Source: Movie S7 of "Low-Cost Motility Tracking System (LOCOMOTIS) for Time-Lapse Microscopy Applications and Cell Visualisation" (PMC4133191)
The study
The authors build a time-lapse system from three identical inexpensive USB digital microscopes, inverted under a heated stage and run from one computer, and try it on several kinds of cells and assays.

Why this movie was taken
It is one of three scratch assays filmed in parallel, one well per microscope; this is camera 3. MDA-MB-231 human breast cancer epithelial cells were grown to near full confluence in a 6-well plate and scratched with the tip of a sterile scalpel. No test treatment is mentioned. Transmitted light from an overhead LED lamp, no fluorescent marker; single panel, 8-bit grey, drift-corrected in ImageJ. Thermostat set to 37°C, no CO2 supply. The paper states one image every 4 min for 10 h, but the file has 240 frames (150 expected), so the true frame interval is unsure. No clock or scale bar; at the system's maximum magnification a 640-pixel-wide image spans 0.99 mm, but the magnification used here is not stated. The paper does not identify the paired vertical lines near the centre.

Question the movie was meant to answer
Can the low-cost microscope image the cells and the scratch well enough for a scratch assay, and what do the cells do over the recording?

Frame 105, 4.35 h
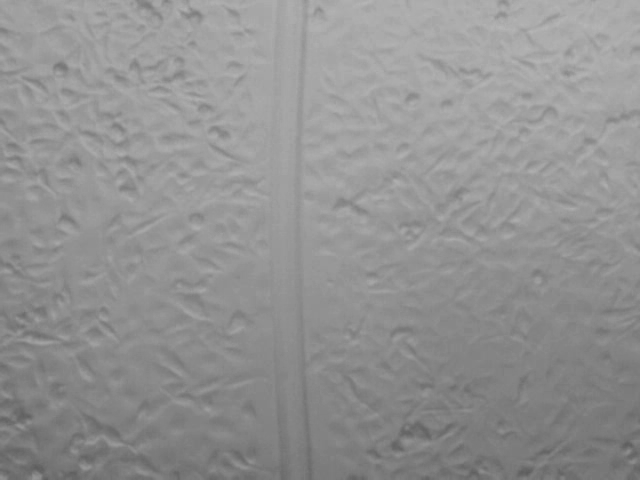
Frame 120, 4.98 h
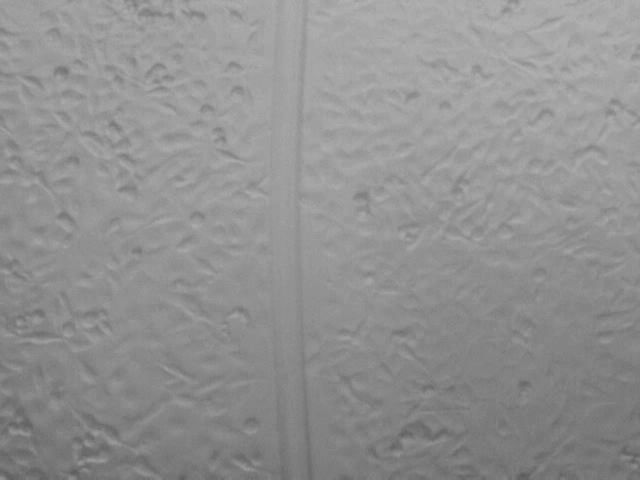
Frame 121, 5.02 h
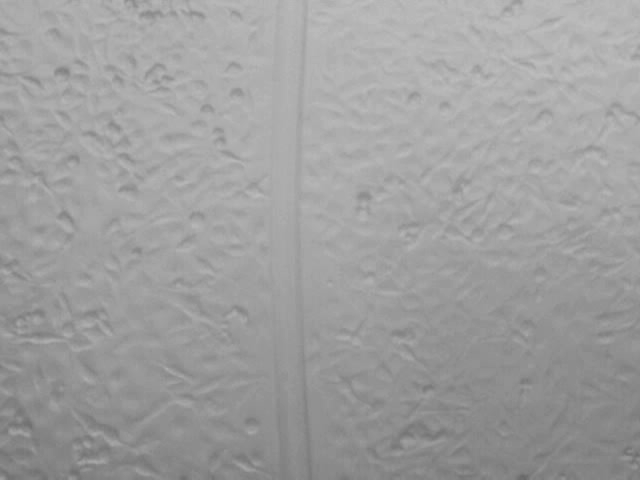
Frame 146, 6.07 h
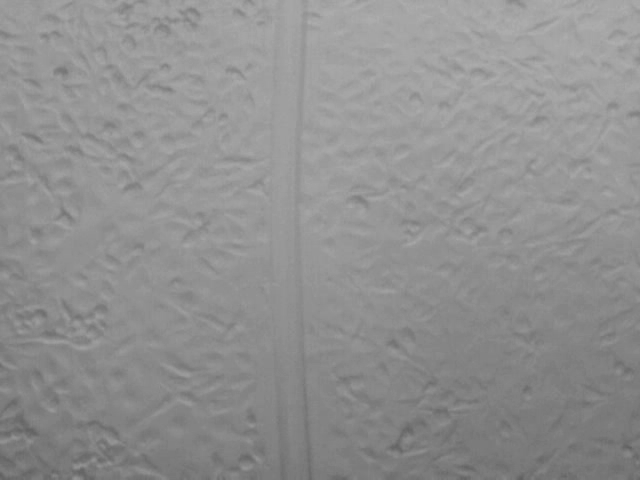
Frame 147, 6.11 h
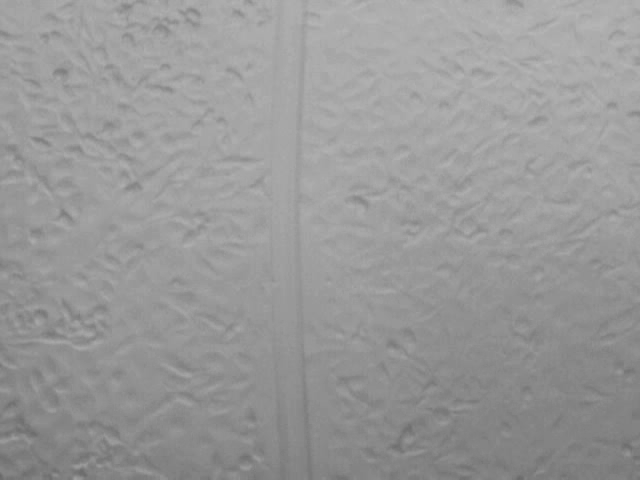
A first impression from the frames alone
A cell stays round for over two hours, breaks into lobes without clear symmetric cleavage, and then apparently re-spreads into a strand instead of dying. Seen: a smooth ball from about 3.7 h to 6.0 h; a diagonal beaded chain at 6.07-6.8 h; flatter forms by 7.1-7.4 h; a long thin strand by 7.7-8.3 h; then a compact dark body in the same place from about 8.5 h. Other probable divisions took roughly half an hour to an hour. Inference: prolonged mitotic arrest ending in slippage or abnormal division fits the long rounding and later spreading; the spreading argues against apoptosis. Reversible non-mitotic rounding remains possible, as does a different cell moving into the spot.

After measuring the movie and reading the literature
A rounded cell breaks apart beside its neighbours
A breast cancer cell stayed a smooth ball for about a quarter of the recording and then abruptly broke into lumps, of which only a small speck could be followed to the end; the dark body taken as its recovery is a neighbour that was there all along, and the strand probably is another neighbour.

What cannot be tested comes first: there is no nuclear, cyclin or death marker and no CO2-buffered control, so mitosis, apoptosis and cause are inferences. Everything below concerns one cell.

The round cell is real. A flat cell contracts over frames 79-87 and then sits as a smooth, still ball until frame 144. That is about 57 frames: 2.4 h if the file covers 10 h, 3.8 h at the stated 4 min. A ball in the same movie that visibly divided was round for about 20 frames. One other cell of the six that I viewed to their exit was round for about as long.

The break-up is also real. Within about three frames the ball becomes several unequal lumps, with local activity twice that of the sheet (99th percentile of random sites). An ordinary division is as active, and my lobe count proved a weak guide, so neither number separates death from division. Drift is below half a pixel and no frames repeat.

The recovery is not supported. The compact dark body is a separate cell just below the ball, followed without a jump from frame 61 to 235. The strand is less certain. Close to the ball its edge can be followed back to before the break in three of six column bands; in the three farther left it cannot. It probably is a neighbour's process, but this is not proven along its length. What can be traced from the ball is a small speck: 12 of 12 backward tracks lead into the ball, and forward it lasts to the end, with about 40% of the ball's dark area. A second lump fades after about frame 195.

The simplest account is a rounded, perhaps mitotic, cell that died by fragmentation, which I put at about 65%. Blebbing and rupture are the usual brightfield signs of death. Slippage and abnormal division together keep about 28%, because a flat survivor would be nearly invisible, and because the other long-rounded cell flattened rather than breaking up.

The other two ten-hour movies gave no scorable repeat (0 of 2). The paper's passages and the one figure of this experiment, Figure 10, do not show the event. Death or slippage after long mitosis is well known under drugs, the nearest paper being PMC3006339. What remains is one unlabelled cell, useful mainly as a caution: in a crowded sheet a neighbour can pass for recovery.

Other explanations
(1) Mitotic slippage with re-spreading (first reader): ~15%. For: long rounding; cell (506,236) flattened after ~55 round frames; the left half of the strand is untraced. Against: the dark body is a neighbour; the strand's right end has an edge present before the break; no spread cell traced from the lumps. 
(2) Abnormal or multipolar division, daughters too flat to see: ~13%. For: lobing lasts ~25 frames; a second lump persists to ~195; lobing cell (170,198) keeps several sizeable lobes to the end; MDA-MB-231 have extra centrosomes in ~35% of cells (introduction of PMC12121739). Against: no daughter of ordinary size. 
(3) Non-mitotic rounding then death: ~15%, counted within the 65%. Cannot be excluded without a nuclear label. 
(4) Reversible non-mitotic rounding, survival: ~5%. 
(5) Image artefact: ~2%. The brightness step at 146-147 comes after the break begins at 144-145.

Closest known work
Nearest: PMC3006339 (opened), competition between death and slippage in mitotic arrest, HeLa, MDA-MB-435S, A549, MCF7. Same: the two fates. Differs: drug or knockdown arrest, mean times of 12-40 h, other lines. Left as new: only one undrugged, unlabelled MDA-MB-231 cell, which adds nothing general. 
PMC5650293 (opened): MDA-MB-231 and other breast lines arrest in mitosis on Wee1 inhibition; single-cell death fates in HeLa; drugged. PMC6838936 (opened): brightfield fate scoring; normal mitosis ~20-40 min; excess light delays mitosis. PMC4490561 (opened): beads-on-a-string protrusions in apoptotic monocytes, not found in the squamous or cervical epithelial cells tested; here the chain is lumps plus a neighbour. PMC10764939 (opened): BCL-XL and mitotic apoptosis. PMC12121739 (opened): extra centrosomes in MDA-MB-231.

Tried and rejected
Loose template tracker (threshold 0.72): 459 tracks, mostly cell edges, discarded. Strict tracker: 32 tracks in S7, of which the other long ones viewed were blurred texture. S5 and S6 needed other templates; S5 hits were mostly slanted spindle cells, S6 gave 1 track, so no rate is claimed. My first draft said that the strand belongs to a neighbour; tracing it in 6 bands upheld this in 3 and not in 3, so it is now 'probably'. A first trace at x=168-176 already jumped at frames 165-170. Lobe count as a test of death against division: rejected, since one division scored 3.4 and a still-round cell 4.2.

